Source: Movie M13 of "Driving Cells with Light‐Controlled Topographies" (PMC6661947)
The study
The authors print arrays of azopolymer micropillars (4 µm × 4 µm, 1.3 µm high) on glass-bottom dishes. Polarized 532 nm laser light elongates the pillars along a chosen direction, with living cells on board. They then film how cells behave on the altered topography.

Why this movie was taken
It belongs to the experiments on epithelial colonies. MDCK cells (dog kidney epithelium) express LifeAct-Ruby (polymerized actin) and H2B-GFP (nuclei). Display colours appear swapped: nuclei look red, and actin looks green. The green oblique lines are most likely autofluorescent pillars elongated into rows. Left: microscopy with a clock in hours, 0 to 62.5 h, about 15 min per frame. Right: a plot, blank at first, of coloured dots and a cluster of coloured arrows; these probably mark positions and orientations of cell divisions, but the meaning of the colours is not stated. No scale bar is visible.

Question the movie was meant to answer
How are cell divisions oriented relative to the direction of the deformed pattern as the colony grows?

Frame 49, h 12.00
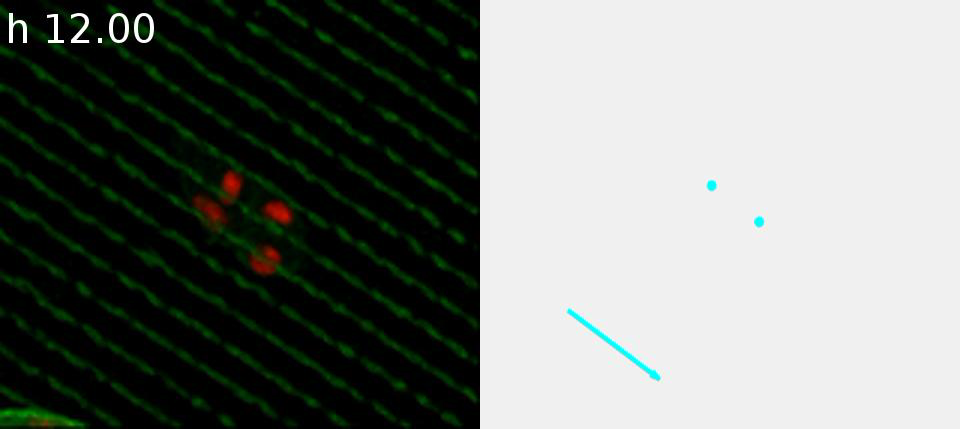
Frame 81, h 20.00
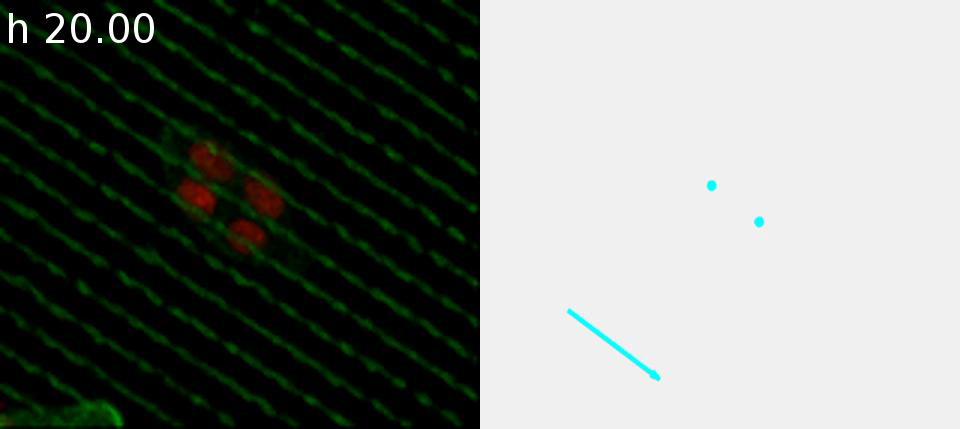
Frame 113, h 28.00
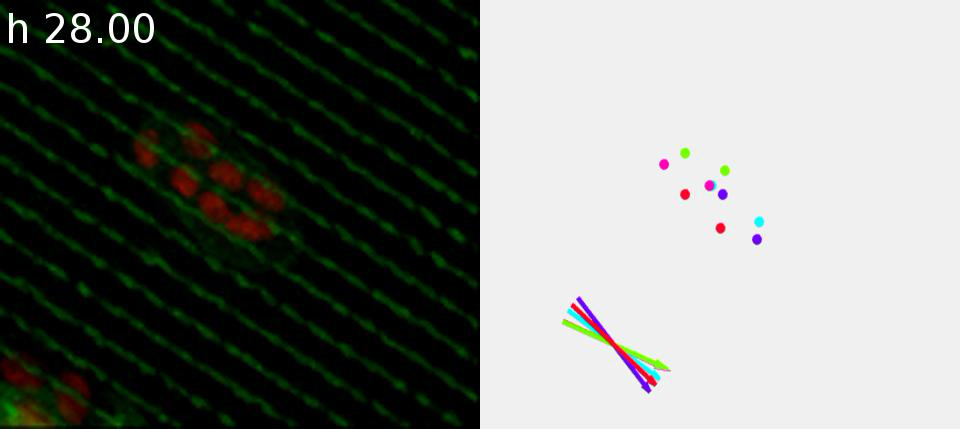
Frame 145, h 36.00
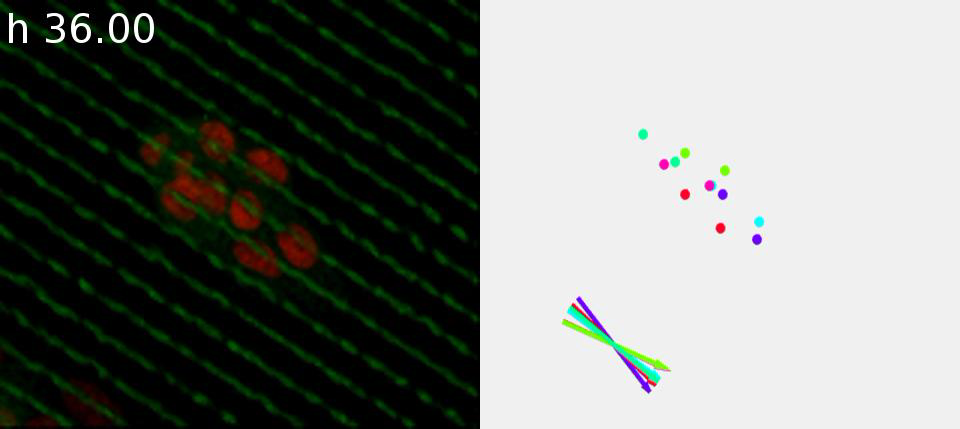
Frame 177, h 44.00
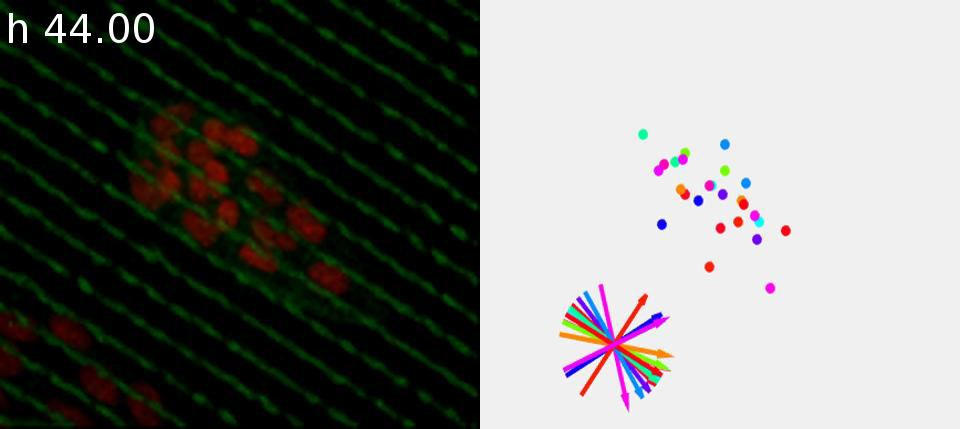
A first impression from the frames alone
Spindles lose the ridge direction as the island crowds, while interphase nuclei keep it. Seen: all six axes scored by 36 h lie within about 20° of the ridges, as does the unscored founder division (about 6°). From 38 h, only 11 of 23 lie within 30°, while elongated interphase nuclei stay typically about 10–12° off the ridges. Known: spindles usually follow a cell shape and adhesion memory, so shape and spindle would be expected to lose alignment together. Inference: above roughly eight cells, junctions, tension or packing may take over spindle positioning without erasing contact guidance of cell shape. The onset looks fairly abrupt, but related cells in one colony are not independent.

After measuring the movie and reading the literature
Early divisions follow ridges; later ones scatter
In one kidney-cell island the first seven divisions ran along the ridges while only 11 of the next 23 came within 30 degrees of them, although resting nuclei stayed aligned; whether crowding causes this cannot be told from one family of cells.

The cause is untested, and the evidence is one complete cell family plus a partial second one. Within those limits the first reader's numbers hold. The ridges lie at 33° throughout, and all 30 divisions from 2 to 32 cells are accounted for. Seven of seven divisions before 36 h fall within 19° of the ridges. Of the next 23, only 11 fall within 30°, and together they cannot be told from random. Raw anaphase plates confirm the drawn axes where readable. An abrupt onset is not established: the hand-picked split looks strong (p about 0.003), but searching for the split gives p 0.11.

Elongated nuclei keep the ridge direction, at medians of about 10-13° from the four-cell stage on, or up to 24° in some windows with stripe filling. At the two-cell stage they were less aligned, 19°. Stripes alone do not create the alignment. Several later cells with ridge-aligned nuclei divided steeply across the ridges (f158, f162, f173, f217). In 20 hand-read later mothers, 12 divisions lay within 30° of the nuclear axis and 10 within 30° of the ridges, no real difference. Cell outlines are unresolved, so whether spindles disobey cell shape is unknown.

Does crowding do it? I cannot tell. In the other ridge movie, M12, 3 of 4 divisions at 4-8 cells, 2 of 8 at 8-16, and 11 of 23 above 16 cells lie within 30°. My first unblinded late count there looked more aligned; blind re-scoring removed that. So late scatter repeats, but the tight start does not clearly do so (p 0.86 within M12), and that colony straddles two ridge directions. Pooled, early divisions differ from the rest at p 0.03. Deviation rises with neighbour number over all M13 divisions (rho 0.39, p 0.03) but not among the later ones (rho 0.16, p 0.44), and edge against interior gives p 0.13.

A constant modest bias with a tidy start (45%) and true weakening by contacts (40%) are close. The source's pooled distribution favours low angles (Fig. 3b), which suits the first; near-random late divisions in both movies suit the second. A contact cue has precedent in MDCK, where E-cadherin/LGN orients spindles (PMC5216124). What is left as new is the split by generation and the comparison with nuclei. Sorting the paper's 139 scored angles by cell number would be the decisive, cheap test.

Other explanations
1. Ridge control of division weakens as neighbours accumulate (40%). For: the pooled contrast above; over all 30 M13 divisions, deviation rises with neighbour number (rho 0.39, p 0.03); M13 later-stage interior 44° (n=12) against edge 30° (n=12); M12 above 32 cells cos2 0.12 (n=20). Against: within later M13 divisions neighbour number does not predict deviation (rho 0.16, p 0.44) and edge/interior gives p 0.13, so the overall correlation largely restates early against late; no further rise beyond 16 cells. The test it needs, perturbing junctions or LGN/NuMA, and more colonies cannot be run here.
2. Late spindles follow the mother cell's own shape (10% as the whole story). For: f152, f215 and f221 match an off-ridge mother nucleus; 12 of 20 hand-read divisions lie within 30° of the mother nucleus against 10 of 20 for the ridges, with a weak departure from random (KS p 0.07). Against: f158, f162, f173, f204, f217 and f220 lie about 48-87° off their mother nucleus; mean 33° against 35° to the ridges, p 0.52; automatic tracking found no prediction but lost some mothers. The needed test, cell outline, cannot be run: outlines are unresolved.
3. Annotation, drift or post-mitotic displacement artefact (5%). Against: checks.

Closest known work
PMC6661947 (source, opened in passages): nearest; same movie, pooled ridge bias of divisions. Left as new: the split by generation and the comparison with nuclei, in one colony.
PMC5216124 (opened, passages): MDCK; E-cadherin recruits LGN/NuMA and orients spindles relative to contacts. Same cells and a plausible competing cue; no ridges, no colony-size series.
PMC6381790 (opened, passages): Xenopus; division best predicted by tricellular-junction shape. It summarises MDCK work (Hart 2017, Wyatt 2015; not opened) in which divisions follow an E-cadherin/tension axis or cell shape. No ridges.
PMC8349555 (opened, passages): stem-cell colonies; after exit from naive pluripotency divisions do not follow the interphase long axis. Similar dissociation, different system.
PMC11165716 (abstract only): stress reorients division in metaphase, overriding interphase elongation in Drosophila.
Eight searches found nothing on division axis against ridge direction as an epithelial island grows.

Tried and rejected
My first, unblinded M12 scoring above 16 cells gave a mean of 28° (n=14, cos2 0.42) and seemed to contradict the finding. Blind re-scoring of rotated, ridge-free tiles gave 37° (n=23, cos2 0.19), so I withdrew that counter-argument. Adding five uncertain pairs gives 36° (n=28, KS p 0.035), so a weak late bias is not excluded. Two pairs outside the 33° ridge zone were dropped.
Automatic anaphase detection returned mostly nuclei split by ridge stripes. Automatic mother tracking jumped between cells and was supplemented by hand reading. A stripe artefact as the source of nuclear alignment was rejected. Abrupt change point: not significant.

